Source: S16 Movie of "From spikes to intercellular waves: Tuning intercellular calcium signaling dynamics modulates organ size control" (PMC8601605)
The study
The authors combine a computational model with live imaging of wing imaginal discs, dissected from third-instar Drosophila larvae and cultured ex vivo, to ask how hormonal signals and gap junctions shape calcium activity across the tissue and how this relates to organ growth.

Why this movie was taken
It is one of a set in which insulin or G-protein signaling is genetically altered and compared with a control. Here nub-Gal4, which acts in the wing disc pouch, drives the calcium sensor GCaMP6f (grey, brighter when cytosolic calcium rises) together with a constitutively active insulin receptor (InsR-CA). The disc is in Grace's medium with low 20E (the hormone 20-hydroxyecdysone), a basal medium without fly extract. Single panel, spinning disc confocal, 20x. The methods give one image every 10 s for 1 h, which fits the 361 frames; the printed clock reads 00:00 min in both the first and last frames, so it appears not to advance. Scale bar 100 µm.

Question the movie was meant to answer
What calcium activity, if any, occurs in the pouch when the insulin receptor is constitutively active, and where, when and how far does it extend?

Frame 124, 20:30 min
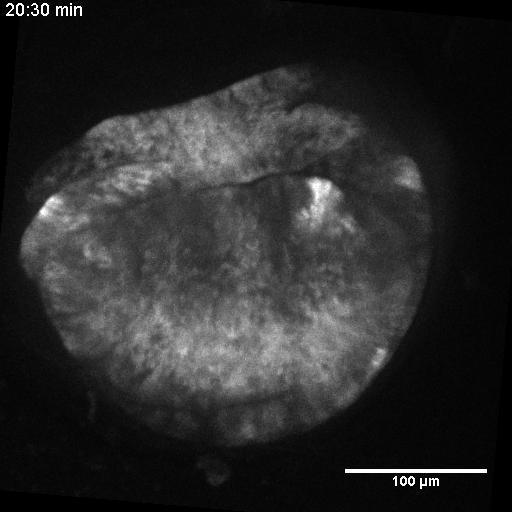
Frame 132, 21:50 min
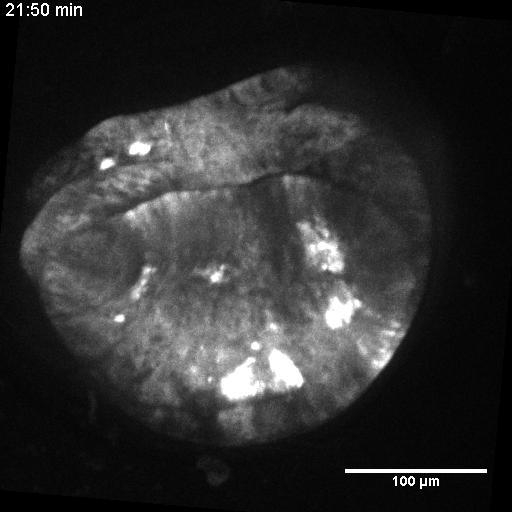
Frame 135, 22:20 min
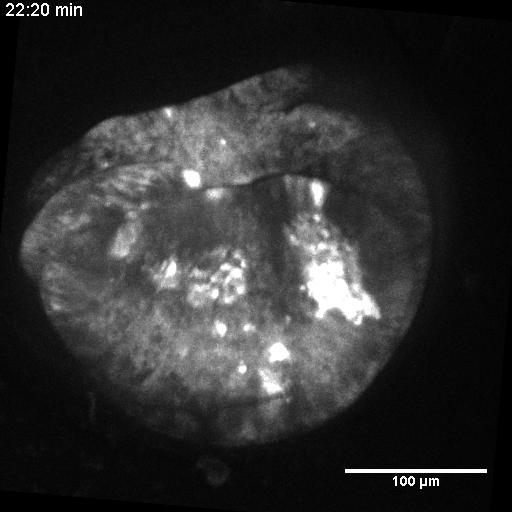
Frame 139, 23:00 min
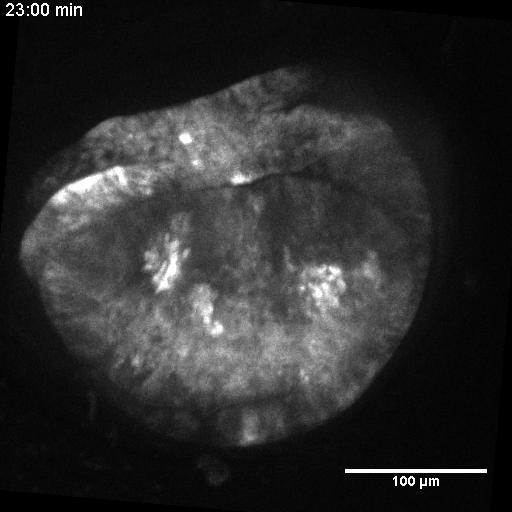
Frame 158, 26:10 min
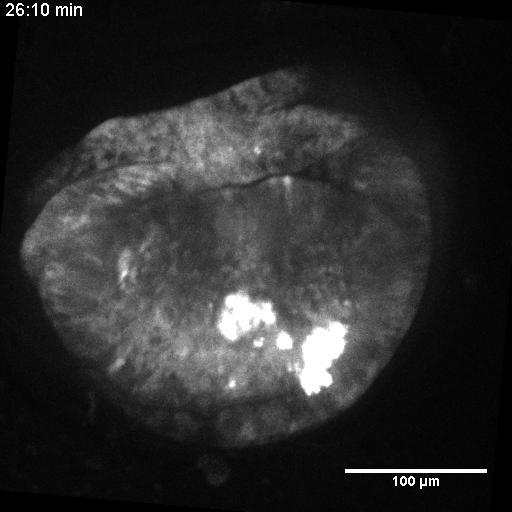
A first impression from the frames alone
Large releases on both sides repeatedly stop at the same strip, which may be an internal barrier to calcium spread. Seen: in the sheets, multicellular releases on either side end close to the same strip, roughly 25-30 µm wide. Mid-pouch groups end along nearly the same line at 22:10, 22:20, 29:00 and 29:20, with a rather straight edge at 29:20. Groups in the neighbouring half end on the other side of the strip at 20:30, 21:50, 22:20, 23:00 and 30:50. Within the fold-side pouch I see only spikes or small groups in or at the edge of this strip (13:40, 41:20). Farther from the fold, releases do cross this axis (joined at 26:30 by the notes), so any barrier is partial. The notes attribute limited reach to patchy IP3 or refractoriness, which would not predict a fixed edge. Established: the pouch is divided by compartment boundaries with distinct gene expression. Inference: lower coupling or lower excitability along a compartment boundary or other pattern element could hold waves back. A local dip of the tissue out of focus could also hide active cells.

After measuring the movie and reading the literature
A silent stripe divides calcium bursts in fly wing
In one young fly wing with overactive insulin signaling, none of 20 calcium bursts that came close to a narrow stripe in its upper half was seen to cross it as one continuous burst during an hour, but whether the stripe blocks them or its cells are partly out of focus could not be tested.

The first reader saw calcium releases end at a weak strip in the fold-side pouch. In this single disc the strip is real. A zone of about 14 by 48 µm hardly lights up in the hour: near-maximum dF/F is 0.4-0.6, against about 2 on the anterior side and 2.5 on the posterior. Of 118 dorsal events, 20 came close to the line and 0 of 20 crossed; random placement gave 8.5 on average. Releases stop from both sides. The line was chosen as the lowest, but 60 shuffles scanned over 15 lines never reached zero. Lines just anterior have only 1-3 crossings, so the poorly crossed zone is wider than the silent core.

The block is neither complete nor long. Activity enters the upper end near the fold, one posterior release enters the strip at frames 136-138, and ventrally groups cross normally.

Is it a barrier, or cells we cannot see? No z-stack, marker or dye transfer exists in these files, so this is untested. The strip is dim and soft haze passes over it. Yet its fine texture is near normal and a cell inside flashed brightly at frame 110; small flashes are four to six times rarer than just anterior. A hidden wave should reappear on the far side. Correlation across the strip is low (0.35-0.37) and not significant, but it has a steady lag of 10-12 frames at its anterior side, and pairs with one band inside the strip are significant. Slow hidden transfer remains possible. I favour poorly coupled or poorly excitable cells at about 45%, with focus close behind.

The figures give anterior left and dorsal up. The strip runs dorsal-ventral at about 62% of pouch width, where the anterior-posterior boundary is expected; that identity is inferred. In the Gq movie S18, correlation is lowest at about 66%, with straight edges, but only in the second half; the first half has another low line. S3 waves show no line. Three other movies are too quiet.

The source paper attributes limited spread to lower gap-junction permeability and describes no regional border in what I read. The nearest known result is confinement of waves at hinge borders (PMC5317010); waves also stop at Inx2-mutant clones (PMC4980486), and a depolarised stripe lies anterior to the boundary (PMC8024891). What is left as new is a silent stripe inside the dorsal pouch, in one disc. A ptc or en marker with z-stacks and dye transfer would decide.

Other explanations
1) Optical: cells of the stripe lie partly out of the focal planes. About 38%. For: dim baseline (about 45-55 against 60-85), soft haze at frames 154-158 and 223-227, a second silent, low-texture area at x~377, y~219, and the possible 10-12 frame lagged relation. Against: near-normal texture and a sharp flash inside; columns as dim as 53-59 reach dF/F ~2. Texture could come from overlying tissue, so this does not settle it.

2) Damage, scar or low sensor expression in this one disc. About 10%. For: one disc, dorsal half only. Against: flashes inside and no visible lesion.

3) Limited reach and repeated initiation sites (patchy IP3, refractoriness), with a gap between them by chance. About 7%. For: sites recur (x~215 and x~330), so the shuffle, which treats events as independent, overstates significance. Against: 0 of 400 shuffles.

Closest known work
Nearest opened: PMC5317010 (Balaji 2017; passages). Waves are confined to the pouch by dorsal and ventral hinge borders, even before folds are deep, and the authors suggest that patterned domains restrict spread. Same: fixed internal borders to calcium waves. What is left as new: a silent stripe within the dorsal pouch.

PMC4980486 (Restrepo and Basler 2016; passages): waves stop at the edge of Inx2-mutant clones, with small 'sparkles' inside. Same: few small flashes in a zone waves do not enter. Differs: made by mutation.

PMC8024891 (passages): a depolarised stripe, with Rpk channel, just anterior to the A/P boundary. Same: a physiologically distinct stripe through the pouch. Differs: no calcium barrier in the passages read.

Memory only, not found: 1980s dye-injection work of Weir and Lo on communication compartments in the wing disc. A lead; if right it is the closest precedent.

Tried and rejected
Horizontal correlation maps and edge-density maps showed no clear line. S18 crossing scan: modest dip, 0.52 against 0.72, with similar lows at the pouch edges; its lowest mask overlap (0.46-0.48) is shared by lines at x 130 and 146-150. S18 by halves: first half 0.55-0.86 at the line and a different low line (-0.16) at x 132-140; second half down to -0.21. Main by halves: x~290 low in both (0.24, 0.38), but x 270-280 rises to 0.63-0.66 in the second half, possibly through the haze. Main ventral correlation is also lowest at x 290 (0.24), although crossings there are ordinary. Translated strip mask: 2-4% of positions are as quiet or quieter, the quietest in the blurred posterior zone. S3: correlation 0.86-0.96 everywhere. S13, S15, S17: active fraction 0.003-0.009 against 0.042.

